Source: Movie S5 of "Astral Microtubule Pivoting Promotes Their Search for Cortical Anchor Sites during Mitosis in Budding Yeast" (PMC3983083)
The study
The authors film live budding yeast (Saccharomyces cerevisiae) in mitosis at high time resolution and track the spindle and the astral microtubules, which extend from the spindle pole bodies at its ends. They compare wild type with mutants lacking Kar9 (a linker between microtubule plus ends and the myosin Myo2) or Num1 (the cortical anchor for dynein).

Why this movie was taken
It is the kar9Δ example for the analysis of spindle and astral microtubule movements relative to the bud. Single panel, greyscale: microtubules labelled with GFP-TUB1. The spindle is the thick bright line; astral microtubules are dim lines extending outwards from it. The cell outline and bud neck are not shown in this channel. Frames are maximum-intensity projections of a z-stack. The caption says imaging was as in Movie S1 (0.4 s intervals, 5 slices), but the printed clock (minutes:seconds, 00:00 to 09:58) suggests longer spacing between frames. Scale bar 2 µm.

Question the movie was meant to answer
How do the spindle and its astral microtubules behave over time in a cell without Kar9?

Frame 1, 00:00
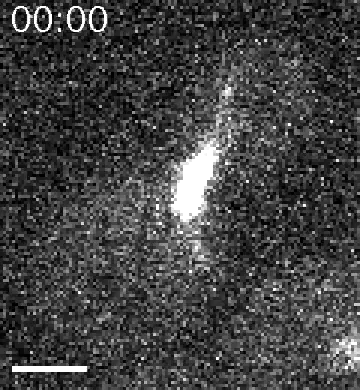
This yeast cell is positioning a mitotic spindle inside an intact nucleus. Spindle pole bodies in the nuclear envelope nucleate microtubules on both faces: inward, to form the bundle that holds and separates chromosomes, and outward, as astral microtubules that probe the cytoplasm and cortex. Because the bud neck fixes the division plane, the spindle must be brought to the neck and aligned along the mother-bud axis. From other work, two pathways do this: Kar9 couples astral plus ends to Myo2, which carries them along actin cables toward the bud, and dynein anchored by cortical Num1 slides astral microtubules along the bud cortex, already in metaphase (PMC6080947). Without Kar9, the movie asks what astral dynamics and dynein can still achieve.

The spindle is bipolar but short, about 2 µm, which fits metaphase. Unpolymerized GFP-tubulin faintly fills the cytoplasm and, over several frames, outlines a large mother, a bud about 4 µm across and the neck between them. One pole lies at the neck, perhaps just through it, and sends an astral microtubule about 2 µm into the bud, with a shorter one beside it. The other pole sends one of about 1.8 µm into the mother. The spindle lies within about 15 degrees of the mother-bud axis, so this cell starts nearly aligned and with a bud-directed microtubule despite lacking Kar9.

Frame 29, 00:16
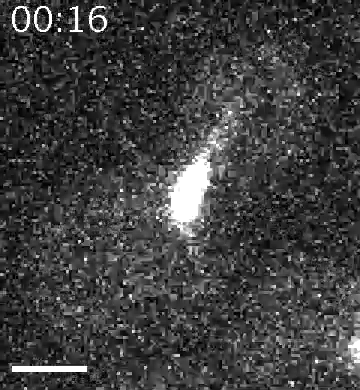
The spindle holds its length and orientation, still about 15 degrees off the mother-bud axis, while the microtubules it sends into the bud rearrange, as expected of a preanaphase cell searching the bud for contacts. The bud-side pole backs off by a few tenths of a micrometre but stays at the neck, so the forces on the spindle are nearly balanced.

The bud-side pole carries at least two astral microtubules at first: one of about 2 µm along one side of the bud and a shorter one about 40 degrees away. Between roughly 10 and 14 s the longer one swings by about 25 degrees toward the shorter, and the two can no longer be told apart. It keeps a length near 2 µm, so this is pivoting, perhaps with bundling, rather than shortening and regrowth. The mother-side microtubule stays at about 1.8 µm and hardly changes direction.

The pivoting could reflect thermal motion, cytoplasmic flow or brief cortical contact. The spindle does not follow it, so there is no sign of a sustained pull, though 16 s is too short to attribute that to missing Kar9.

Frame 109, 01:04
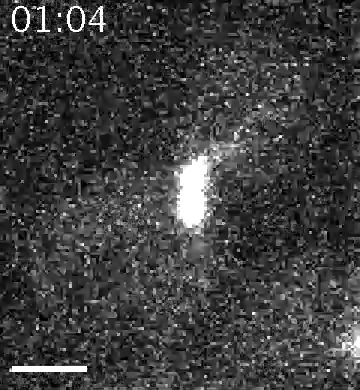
The spindle, still short and preanaphase, begins to turn away from the mother-bud axis, while the microtubules in the bud sweep across it the other way. The spindle stays near 2 µm and turns by about 15 degrees, mostly in the last 10 to 15 s, which puts it about 30 degrees off the axis. Two bud-side microtubules, about 20 degrees apart between 00:32 and 00:46, come together near 00:48 into one brighter track about 2 µm long. From 00:16 their base has swung by about 45 degrees.

The swing starts first, and the bud-side pole does not move toward the microtubule tips; it backs off by about 0.2 µm. That argues against a simple pull through them, and plus ends pushing or sliding along the bud cortex could explain it.

The mother-side microtubule grows from about 1.9 to 2.5 µm by 00:50, roughly 1 µm per minute and within the range reported for yeast (PMC6754230), and also swings by about 20 degrees. Forces therefore act, or can act, at both ends, and whole-nucleus rotation is a further possibility.

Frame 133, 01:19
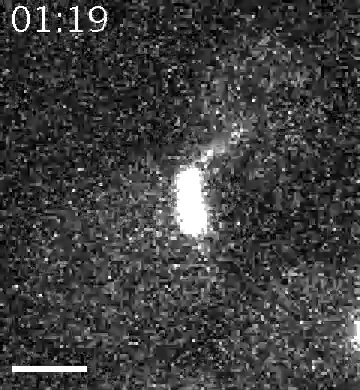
The spindle keeps turning away from the mother-bud axis and is also pushed or drawn back from the neck, still without elongating. It turns another 12 to 15 degrees by about 01:14 and then holds, roughly 45 degrees off the axis. The bud-side pole retreats about 0.35 µm and is now level with the neck, while the opposite pole shifts about 0.3 µm sideways, the other way.

The bud-side signal separates again into two tracks about 20 degrees apart from 01:08, so the apparent bend near the pole at 01:16 is more likely two microtubules than one buckled polymer. Their reach of about 2 µm does not shrink as the pole retreats. Plus ends pushing on the bud cortex would do this, but buckling can no longer be cited as support.

The mother-side microtubule is present throughout and shortens from about 2.3 to 1.9 µm. A dynein pull there could contribute, yet that pole moves mostly sideways rather than along the microtubule. In this interval the net effect is loss of alignment.

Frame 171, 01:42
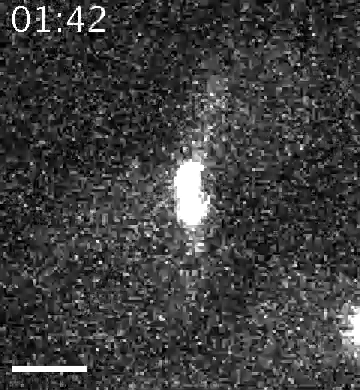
The spindle stops turning and recoils by about 5 degrees while the astral microtubules at both ends reorganize. The bud-side pole moves back toward the neck by about 0.2 µm, mostly by 01:26, and the spindle then holds about 40 degrees off the mother-bud axis at just under 2 µm, so it is still preanaphase.

The two bud-side microtubules splay widely: one keeps its strong lean while the other, about 30 degrees away, points closer to the spindle axis and reaches about 2.4 µm. The strongly leaning one fades by about 01:40, leaving the other dominant. The apparent swing back is therefore partly a change in which microtubule is seen. Loss of the leaning microtubule, by catastrophe or release from the cortex, would remove a push and could explain the recoil; tilting out of the slices would look similar.

The mother-side microtubule shortens from about 1.9 to 1.1 µm. That is near 2 µm per minute, which matches reported yeast shrinkage (PMC6754230), so this is plausibly real depolymerization. The pole does not travel along it, so no sustained pull is evident.

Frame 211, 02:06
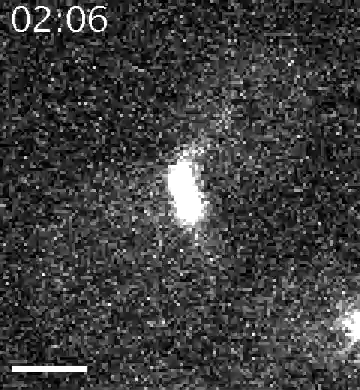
The spindle turns further from the mother-bud axis, and the bud-side microtubules again swing the other way, without elongation. The bud-side signal leans about 20 degrees further and gathers into one bright track by about 01:57, so the microtubules have probably bundled or one has replaced the other. The spindle turns by 10 to 13 degrees, mostly between 01:50 and 01:57, and now lies about 50 degrees off the axis and nearly 70 degrees from its bud microtubule.

The bud-side pole moves about 0.3 µm away from the microtubule, along the mother side of the neck, while the opposite pole barely moves. A second retreat from a bud-side microtubule favours pushing or sliding of its plus end over a pull, though whole-nucleus rotation remains possible.

The bud microtubule keeps a length of 2.1 to 2.2 µm after 01:57 even in frames where its tip is hard to see. The spindle then stalls with little recoil, so whatever turned it has not been released. The mother-side microtubule persists and regrows slightly, from about 1.1 to 1.4 µm.

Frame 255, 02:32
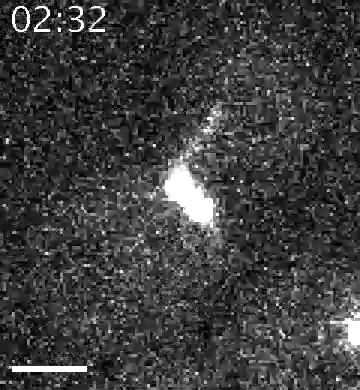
The spindle resumes turning in the same sense after a pause, pivoting about its middle until it lies more than 70 degrees off the mother-bud axis. It barely turns until about 02:19, then rotates by 20 to 25 degrees, fastest after 02:24. Both poles move about 0.4 µm in opposite directions while the spindle centre stays within 0.1 µm of its place. At about 1.8 µm it is still preanaphase, the slight shortening probably being tilt.

The bud microtubule keeps its direction to within about 5 degrees and its length near 2.2 µm, and its tip stays about 2 µm past the neck. The spindle therefore turns against a nearly fixed microtubule.

The mother-side microtubule, about 1.4 to 1.6 µm long, swings by about 20 degrees in the sense opposite to the spindle, the same relation seen earlier at the bud side. Opposed turning at both ends argues against the nucleus simply carrying its microtubules round. Two asters pushing against opposite sides of the cell would make such a couple, turning the spindle without shifting it, but dynein acting sideways at either end is not excluded.

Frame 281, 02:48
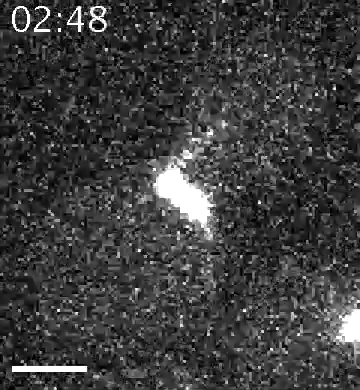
The spindle's turn slows in the same sense, leaving it roughly perpendicular to both the mother-bud axis and its bud microtubule, which is about as misaligned as it can be. It turns about another 10 degrees without elongating, so it is still preanaphase.

The bud-side pole retreats by about 0.2 µm and now sits about 0.5 µm on the mother side of the neck, while the other pole hardly moves. The bud microtubule leans about 5 degrees further and lengthens from about 2.2 to 2.5 µm, yet its tip stays about 2 µm past the neck. A microtubule that gains length at a fixed tip while its pole backs away is what pushing against a fixed site would produce. The tip lies near the middle of the bud in projection, however, so contact would have to be with the cortex above or below, which these images cannot show.

The mother-side microtubule is present throughout, growing from about 1.6 to 1.8 µm and continuing to swing. Its pole does not advance along it, so a pull there is not supported, whereas a push from a growing plus end remains possible.

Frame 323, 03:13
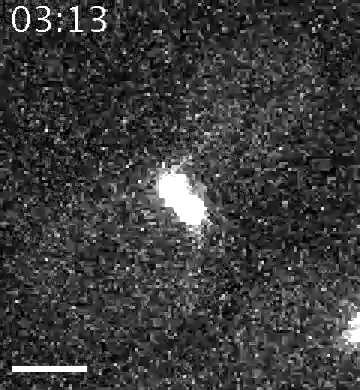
The spindle reaches its greatest tilt, almost perpendicular to the mother-bud axis near 03:02, and then turns back by about 9 degrees by 03:13, while the astral microtubules at both ends grow. It stays at 1.7 to 1.8 µm, so it is still preanaphase.

The bud microtubule lengthens from about 2.5 to 3.0 µm, but dims by roughly half. Loss of one member of a bundle, or drift out of the best focus, could explain dimming without shortening, and losing one of two pushing microtubules might relax the spindle. Disassembly of the whole microtubule is not what drives the return.

The mother-side microtubule grows faster, from about 1.8 to 2.7 µm, near 2 µm per minute, and swings on toward the far end of the mother. Its pole shifts about 0.2 µm outward, toward that microtubule, as the spindle turns back, and the bud-side pole moves about 0.1 µm the other way. A brief dynein pull at the mother side would move the pole like this, but so would relaxation of a strained spindle, and growth during the movement gives no sign of end-on shortening.

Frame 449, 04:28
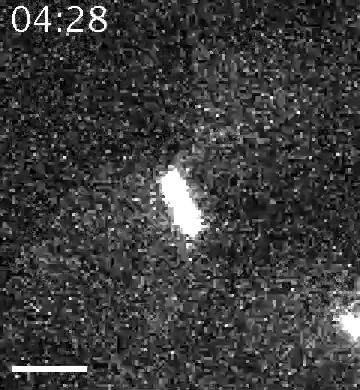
The spindle first turns about 10 degrees away from the mother-bud axis again, by 03:38, then pivots back by about 20 degrees, mostly by 04:14, while long astral microtubules extend from both poles. It now lies about 60 degrees off the axis and at 1.7 to 1.9 µm is still preanaphase.

The bud microtubule grows from about 3.0 to 3.8 µm, its tip advancing across the bud to about 3 µm past the neck, at a mean rate near 0.6 µm per minute, ordinary for yeast (PMC2958848). It is present while the spindle turns back, so loss of its push cannot explain the return.

The mother-side microtubule grows to about 3.4 to 3.6 µm by 03:33 to 03:51, when its tip nears the far cortex of the mother, and then shortens to about 2.9 µm. As it shortens, its pole moves about 0.4 µm outward and the bud-side pole about 0.25 µm the other way. A shortening microtubule attached to the mother cortex, with dynein or without, could pull the pole this way; catastrophe ending a push on it would also allow the return.

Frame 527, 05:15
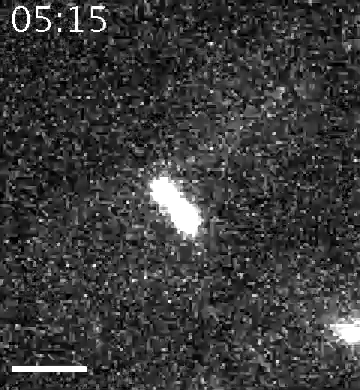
The spindle still turns back and forth without elongating, now in a slow phase and a fast one. It drifts a further 8 degrees toward the mother-bud axis by about 05:04, then swings away by nearly 20 degrees in the last 8 to 10 s, ending about 70 degrees off the axis. At 1.7 to 1.9 µm it remains preanaphase.

The bud microtubule stays long throughout, about 3.8 to 4.1 µm, and reaches about 4.5 µm during the fast swing as its tip comes close to the far cortex of the bud. Its direction changes by only about 5 degrees. The bud-side pole is driven back about 0.3 µm, and the opposite pole shifts about 0.2 µm. A growing plus end meeting the bud cortex and pushing its pole away would explain a sudden retreat at this moment, though contact itself cannot be resolved.

The mother-side microtubule shortens steadily from about 2.9 to 2.0 µm, roughly 1.2 µm per minute, and swings by about 20 degrees. It is no longer near the far mother cortex, so its loss may also have removed a support that helped hold the spindle.

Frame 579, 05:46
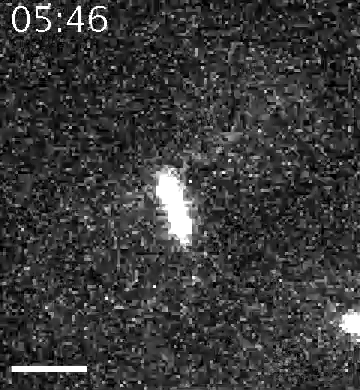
The spindle undoes the previous swing, turning back by about 20 degrees toward the mother-bud axis without elongating, so it is still preanaphase and not held in any orientation. It turns roughly 12 degrees by 05:26, nearly stalls until 05:40, then turns again by 05:46, ending about 55 degrees off the axis. Both poles move 0.25 to 0.3 µm in opposite directions, so the spindle pivots near its middle.

The bud microtubule remains about 4.4 to 4.6 µm long with its tip near the far cortex of the bud. The return therefore happens without its disassembly. Elastic relaxation after slippage along the cortex, or a weak pull from the bud cortex, would both move the attached pole this way.

The mother-side microtubule shrinks from about 1.9 µm to below detection, about 1 µm, by roughly 05:35. The second part of the turn follows its loss, so a pull through it cannot have caused that part; its removal may instead leave the bud microtubule as the main influence.

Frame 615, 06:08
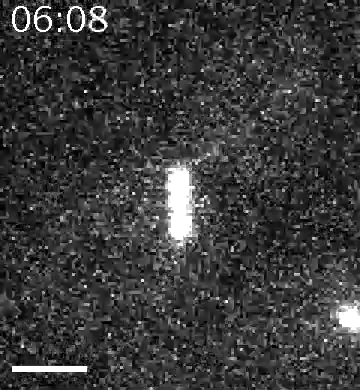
The spindle holds its orientation for about 10 s, then starts a steady turn toward the mother-bud axis, without elongating, so it is still preanaphase. It changes by only a few degrees until 05:57, then turns by about 17 degrees by 06:08 and lies about 35 to 40 degrees off the axis. The bud-side pole moves about 0.4 µm toward the neck and its centre, and the opposite pole about 0.2 µm.

The bud microtubule now spans the bud, about 4.5 µm from its pole, with its tip at or near the far bud cortex. That tip stays put while the pole approaches it, and the microtubule keeps its direction, so the narrowing angle comes from the spindle's turn. Cortical dynein in the bud could be drawing the pole in; in other kar9Δ cells spindle correction is mostly dynein-driven sliding along the bud cortex (PMC6080947). Relaxation of a bent, pushing microtubule would look much the same over this short time.

The mother-side microtubule is very short or absent at first and only faintly returns toward 06:08, so it is unlikely to have started the turn.

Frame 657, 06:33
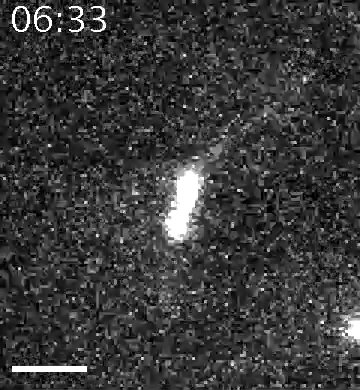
The spindle keeps turning toward the mother-bud axis without elongating, so it remains preanaphase. It rotates about 16 degrees, with one step by 06:13, little change until about 06:28, then another step. Together with the previous interval it has turned roughly 30 degrees since 05:57 and now lies only about 20 degrees off the axis.

The bud-side pole moves about 0.35 µm, mostly sideways into the neck region, while the opposite pole shifts about 0.2 µm the other way and the centre hardly moves. The spindle is being turned more than carried.

The bud microtubule shortens slightly, from about 4.5 to 4.2 µm, while its tip stays at the far bud cortex. Shortening against a fixed tip as the pole approaches fits a pull through a captured end; elastic recoil of a bent polymer could contribute to the turn but would not by itself shorten it. The difference is small and the tip faint, so confidence is low.

The mother-side microtubule regrows to about 2.3 µm by 06:33. Growth there could only push its pole, so it is an unlikely source of a pull.

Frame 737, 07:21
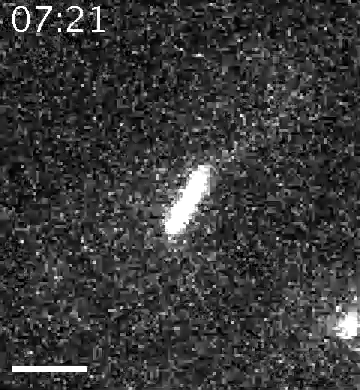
The spindle comes nearly into line with the mother-bud axis and stays there without elongating, at about 2 µm, so it remains preanaphase. It turns about 15 degrees, mostly by 06:57, then changes by only a few degrees. Since 05:57 it has turned by roughly 45 degrees, and it is now within about 10 degrees of the axis.

The bud-side pole moves a further 0.35 µm, to the plane of the neck and slightly past it. Since 05:57 it has approached the bud by about 0.65 µm along the axis as well as crossing the neck sideways. The bud microtubule shortens from about 4.2 to 3.6 µm while its tip remains at or near the far bud cortex, so the pole is being brought closer to a nearly fixed end.

This fits tension through a bud microtubule better than pushing. Dynein capturing a shrinking plus end at the bud tip can do this in other strains, although sliding is the usual route in kar9Δ cells (PMC6080947). No dynein marker is present, so the motor is a guess. The mother-side microtubule weakens from about 2.3 to 1.4 µm and does not appear to drive the movement.

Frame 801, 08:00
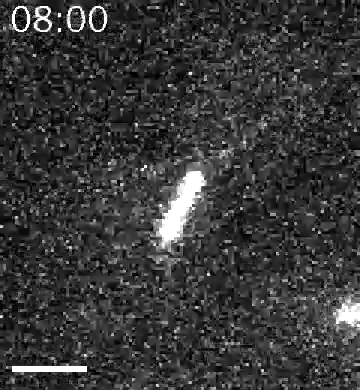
The spindle lines up with the mother-bud axis almost exactly, then begins to slip back, so whatever aligned it is not a lasting hold. It turns 5 to 8 degrees further by about 07:37, stays until about 07:52, and by 08:00 has turned back by about 10 degrees. At about 2.1 µm it remains preanaphase.

This time the spindle also shifts bodily, with both poles moving about 0.2 µm away from the neck, mostly after 07:52. The cell outline does not move, so this is a real retreat into the mother. The bud microtubule still runs about 3.7 µm to the far bud cortex, so its contact there does not keep pulling the pole in. The retreat could reflect a renewed push through it or release of tension.

Alternatively, force may come from the mother side, where a faint microtubule of about 1.7 µm is visible at 07:33 to 07:45 and is down to about 1 µm by 08:00. The pole moves roughly in its direction as it shortens, as a brief pull would do, but one movement cannot separate push from pull.

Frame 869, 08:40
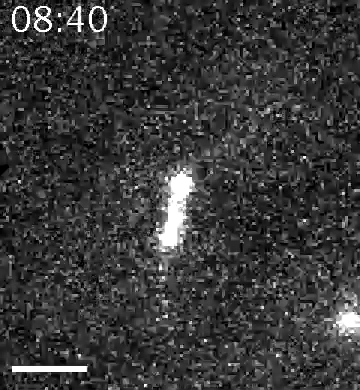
The spindle turns away from the mother-bud axis again without elongating, so at about 2.1 µm it remains preanaphase. It barely turns until 08:14, then rotates by about 12 degrees by 08:40, ending 20 to 25 degrees off the axis.

The bud-side pole does most of the moving, about 0.4 µm sideways and back from the neck, while the opposite pole shifts about 0.2 µm. The bud microtubule is still traceable over 3 to 3.7 µm and leans much as before, so its angle with the spindle widens. This fits a plus end pushing against the bud cortex, or slack in a microtubule no longer under tension, better than a pull through it.

The mother-side microtubule lengthens from about 1 µm to nearly 2 µm by 08:40, lying roughly in line with the spindle, a plausible amount of growth for half a minute. Because that pole moves little and its microtubule grows rather than shortens, the pull suggested at 08:00 does not continue.

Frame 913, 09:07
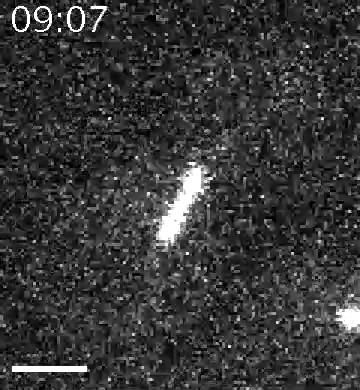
The spindle reverses once more, swinging back toward the mother-bud axis without elongating. At about 2.2 µm it is still preanaphase, and neither orientation is being held. It hardly turns until 08:57, then rotates by about 15 degrees by 09:07, which undoes the previous turn and leaves it within about 10 degrees of the axis.

The bud-side pole moves about 0.4 µm back to the neck while the opposite pole shifts about 0.2 µm, also toward the bud, so force probably acts mainly at the bud side. The bud microtubule is faint but becomes shorter, from about 3.7 to 3.1 µm, as its pole approaches, and leaves the pole more steeply. A brief pull from the bud, perhaps by dynein, would look like this; recoil of a bent, pushing microtubule could straighten it but would not readily shorten it.

The mother-side microtubule persists at about 1.8 µm, so its loss does not trigger the turn, and the spindle moves away from it.

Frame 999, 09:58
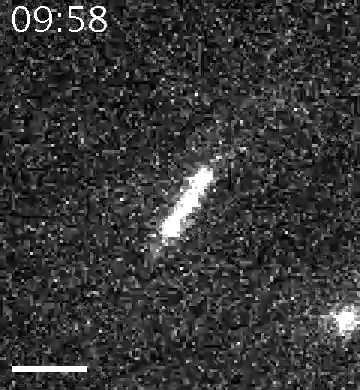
The spindle settles along the mother-bud axis and holds this orientation to the end of the movie. It turns about 5 degrees, mostly by 09:33, then varies by only a few degrees, within about 7 degrees of the axis. The bud-side pole advances about 0.25 µm to a position at or just through the neck, and the opposite pole follows by slightly less.

The bud microtubule still reaches roughly 3.3 to 3.7 µm, close to the far bud cortex, and lies about 20 degrees from the spindle axis. The mother-side microtubule, faint but near 2 µm, swings into line with the spindle by 09:58. With microtubules extended on both sides, weak tension could stabilize this arrangement, but so could relaxed polymers; a similar alignment around 07:37 was lost.

Over ten minutes the spindle stayed near 2 µm, with no anaphase elongation and no passage into the bud. It lost its alignment, became nearly perpendicular to the axis and recovered, which fits loosely guided positioning without Kar9 but with some remaining astral force, possibly from dynein.

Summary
Budding yeast positions its spindle through astral microtubules, which reach from the spindle poles to the cell cortex. There they may be pulled by cortical dynein, guided by Kar9 along actin cables, or push as they grow. In this kar9Δ cell the spindle stayed near 2 µm from 00:00 to 09:58, so it remained preanaphase. Faint cytoplasmic GFP-tubulin outlines mother, bud and neck, so its movements can be read against the mother-bud axis. It began about 15 degrees off that axis with one pole at the neck. Until about 03:02 it rotated away, through nearly 70 degrees, until almost perpendicular, and the bud-side pole backed about 0.7 µm from the neck plane or slightly more. It then rocked back and forth until 05:57. From 05:57 to about 07:37 it turned by about 50 degrees into alignment, partly lost it by 08:40, regained it by 09:07 and ended within about 7 degrees of the axis, with the pole again at the neck. Both poles carried astral microtubules for most of the time. The bud side had at least two at first; later one track grew from about 2 µm at 02:00 to 4.5 µm by 05:50, spanning the bud. The mother-side one grew and shrank repeatedly: 2.5 µm near 00:50, about 1 µm at 01:45, 3.5 µm near 03:45, undetectable by about 05:40, and about 2 µm again later.

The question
The movie answers this largely, for one cell. A bud-directed microtubule was present almost throughout, so Kar9 was not needed for microtubules to enter this bud, but the spindle was not held on the axis (00:00, 02:48, 04:28, 07:21, 08:40, 09:58). The bud-side pole left the neck and came back, and the spindle did not pass into the bud. In the paper's wild-type Movie S4 the preanaphase spindle varied over less than 20 degrees in its first three minutes, against about 65 degrees here; its caption reports later movement into the bud. In the other kar9Δ example, Movie S2, the spindle starts roughly perpendicular to the axis and long microtubules are visible at both poles. This comparison of single cells suggests weak orientation without Kar9 but cannot measure its frequency. Faint tips, projection and the lack of dynein, Num1 or cortex markers leave forces and contacts inferred.

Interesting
First, the realignment from 05:57 to 07:21 occurred while the bud microtubule's tip stayed at or near the far bud cortex and its length fell from about 4.6 to 3.6 µm, with the pole approaching the bud by about 0.65 µm. This could mean a pull through a captured, shortening end. Confidence is moderate for the geometry, low for dynein: in other kar9Δ cells correction is mostly by sliding along the bud cortex, while capture and shrinkage at the bud tip was seen when lateral Num1 was lost (PMC6080947). Labelled dynein and Num1, and kar9Δ cells with reduced dynein activity, would test this.

Second, during the loss of alignment (01:04–01:19, 01:42–02:48) microtubules and spindle turned in opposite directions, at both poles by 02:32, and the bud-side pole retreated while its microtubule kept or gained length. Growing plus ends may push the spindle around when Kar9 does not guide them. Confidence is moderate to low. Cutting one microtubule with a laser, with the cortex marked, should release a push.

Third, the mother-side pole also made a microtubule of up to 3.5 µm, whereas in wild-type preanaphase cells the mother-facing pole has few and short ones (PMC6754230). The reach here is clear, but its cause is not; age-marked pole bodies and full-depth imaging in many cells would show whether loss of Kar9 changes this asymmetry.

